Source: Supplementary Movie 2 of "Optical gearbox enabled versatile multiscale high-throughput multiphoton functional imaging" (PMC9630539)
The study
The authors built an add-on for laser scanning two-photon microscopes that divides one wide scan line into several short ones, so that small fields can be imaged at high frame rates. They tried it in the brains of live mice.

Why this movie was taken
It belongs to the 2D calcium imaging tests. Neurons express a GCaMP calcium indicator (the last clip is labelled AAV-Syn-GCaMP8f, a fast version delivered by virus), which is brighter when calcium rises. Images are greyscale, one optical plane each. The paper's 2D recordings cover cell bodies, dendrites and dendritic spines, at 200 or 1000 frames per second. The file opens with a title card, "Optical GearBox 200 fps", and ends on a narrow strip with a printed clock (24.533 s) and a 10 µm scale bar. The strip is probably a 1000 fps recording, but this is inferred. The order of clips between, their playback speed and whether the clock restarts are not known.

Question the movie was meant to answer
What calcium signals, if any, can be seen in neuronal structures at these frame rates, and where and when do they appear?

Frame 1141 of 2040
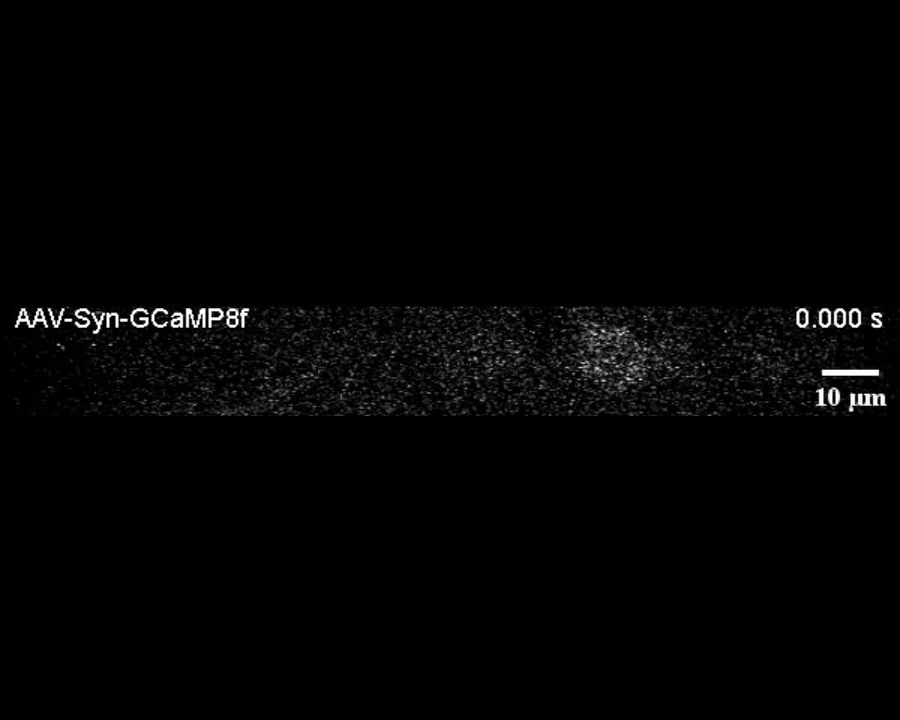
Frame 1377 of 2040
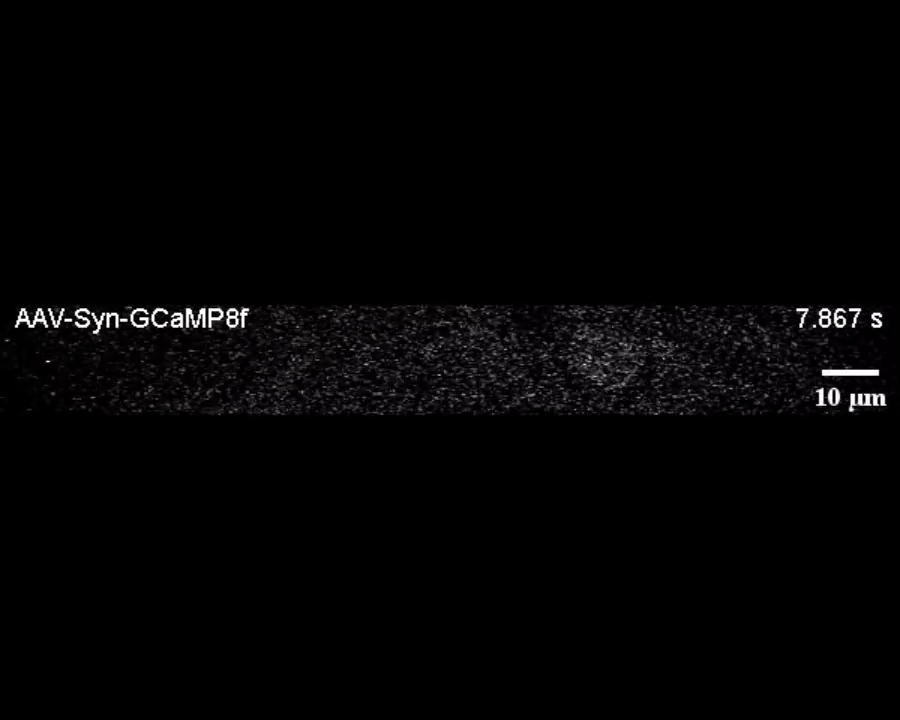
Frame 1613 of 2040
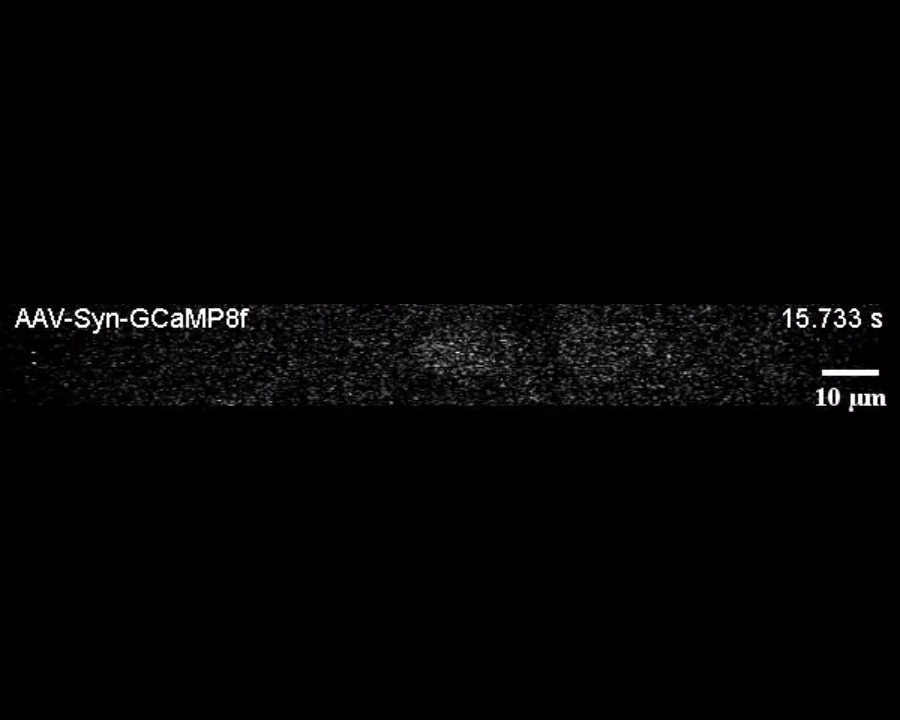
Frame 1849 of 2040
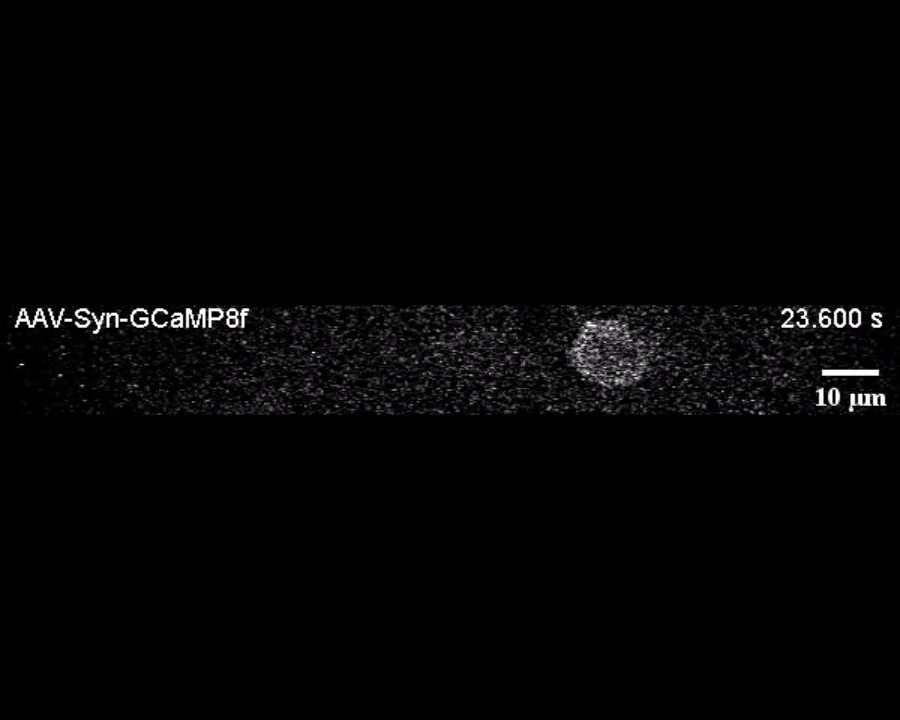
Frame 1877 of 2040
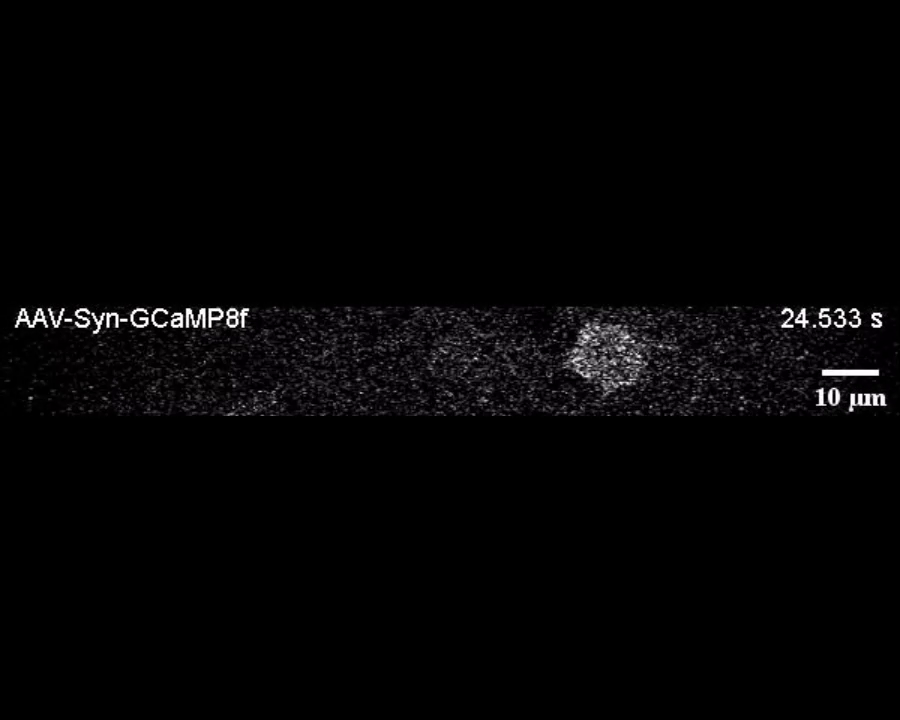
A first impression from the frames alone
The presumed nucleus follows the cytoplasm with a delay on the rise and on the fall, and repeats this in several bouts. Seen: at 17.3 s the cell is a bright ring with a darker centre, at 19.2 s a filled disc, at 20.9 s a dimmer patch weighted to the centre. By the notes' measurements the centre reaches half height about 0.3 s after the rim and falls to half about 0.8 s later. The 1.3 s bout begins as a ring, and the 23.6 s ring becomes more filled by 24.5 s. Established: GCaMP without a nuclear signal is mostly cytosolic, calcium crosses nuclear pores, and nuclear signals are usually slower. Inference: nuclear calcium is being read by leaked indicator, so the nucleus integrates a bout over about a second, which could matter for activity-dependent transcription. Out-of-plane cytoplasm should brighten with the rim, so it explains the lag poorly, but rim saturation in the display or a focal shift tied to each bout could mimic it.

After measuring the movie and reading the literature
Nerve-cell centre lights up after its rim
In two nerve cells of a living mouse brain, the centre of the cell (probably its nucleus) brightened and dimmed a fraction of a second after the surrounding rim, as if it smoothed the rim's calcium signal over about half a second.

Three things are missing: a nuclear marker, depth data and the raw 1 ms frames. That the centre is the nucleus is therefore an inference, and a focus shift is not fully excluded. My test of focus on distant background was uninformative, because deliberately blurred or shifted images hardly changed its score.

What is seen is clear. When the more active neuron in the 1000 fps strip starts its large bout at about 16.9 s, a bright ring appears around a dark round centre. It becomes a uniform disc over the next half second and ends as a rounder patch brightest in the middle. The centre passes half height 0.31 s after the rim and falls to half 0.63 s after it. All four bouts of this cell, and the single bout of a second cell, prefer a lagged centre: 5 of 5 bouts in 2 of 2 cells. The fitted time constant is about 0.4-0.6 s, while the gain varies from 0.69 to 1.72. Frames are 133 ms apart, so the shortest rise lag, 0.14 s, is about one sample.

The second cell's dendrite keeps time with its rim, and halves of the rim show no lag against each other, so the method does not invent one. Display saturation cannot explain it: the same rim brightness goes with a centre of 22 on the rise and about 90 on the fall, and changing gamma leaves the constant unchanged.

Some measurements cut the other way. Nearby background changed during the ring and disc phases and then recovered, from the cell's glow or a slight focus change. Timing is graded inward, without a step that would mark the nuclear envelope. At 200 fps only 1 of 4 cells is clear, 2 are marginal and 1 shows no lag. In Movie 3 one soma shows a slower central fall, and its rise is unresolved.

The best reading, about 82%, is nuclear calcium following cytoplasmic calcium, read by jGCaMP8f inside the nucleus. What sets the delay is untested, as is any link to transcription.

The passages and figures I could open treat each soma as one region; the image of Supplementary Fig. 4 could not be viewed. The principle is known: the jGCaMP8 paper says nuclear signals are slower, while uncaging work found no measurable envelope delay with much slower signals. What remains new is a within-cell time constant from two cells in vivo. At half-rise it delays the whole-soma trace by only 0.07 s in the one bout measured.

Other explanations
1. Focus shift tied to bouts (about 7%). For: near-background pattern changes in ring and disc phases and recovers; outline area falls 3943 to 3216 px. Against: centroid moves at most about 1.5 px; the outline shrinks gradually as the rim dims; cell 1's rim-minus-centre trace stays flat while cell 2 fires, though cell 1 is then dim. A distant-background test was uninformative. Not excluded. 
2. Slow inward calcium diffusion with no nuclear barrier, or no nucleus in the plane (about 6%). For: graded shell timing. Against: dark round centre at onset in 2 of 2 cells. 
3. Out-of-focus cytoplasm as sole cause (about 3%): would brighten with the rim; may supply the early centre signal. 
4. Display saturation or contrast scaling (under 2%): cannot give hysteresis; tau unchanged by gamma; lag present in bouts with almost no saturation. 
5. Indicator kinetics within the nucleus, a mechanism variant not separable here: jGCaMP8f slows with use, which could lengthen the fall but does not readily delay the rise.

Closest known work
Nearest: PMC10060165 (jGCaMP8 paper, opened at passages). It states that Ca2+ signals are slower in the nucleus, citing Bengtson and Bading 2012 (not opened), and that GCaMPs without an export signal are only fairly nuclear-excluded. Same principle and indicator family. Left as new: a within-cell rim-to-centre time constant in vivo, from 2 cells. 
PMC9699699 (GCaMP-X, opened at passages): in cortex, GCaMP6m neurons in nucleus-filled or long-expressing groups have slower on/off rates, ascribed to indicator damage. Compares cells, not compartments of one cell. 
PMC1950097 (Eder and Bading 2007, opened at passages): no measurable delay across the neuronal nuclear envelope after uncaging, with half-times of 3-14 s. A result against an envelope barrier, though such slow signals could hide a 0.4 s lag (inference). 
PMC12045362 (opened at passages): use-dependent slowing of jGCaMP8f. 
PMC4957432 (opening only): model of nuclear-pore calcium coupling.

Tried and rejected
Repeated frames: only before the clip starts (1125-1137). Saturation, gamma and within-compartment lag: do not explain the delay. Distant-background focus test: uninformative, positive controls failed. Near-background test: changed during the big bout, ambiguous. Unity gain: dropped. Sharp step at one radius: not seen. 'About one second' and a 0.8 s fall lag: replaced by about 0.4-0.6 s and 0.63 s. Movie 3 as a full replicate: too slow, a projection, soma cut by the panel edge. Ten literature searches found no in-vivo single-cell rim/centre lag, within open papers by title and abstract only.

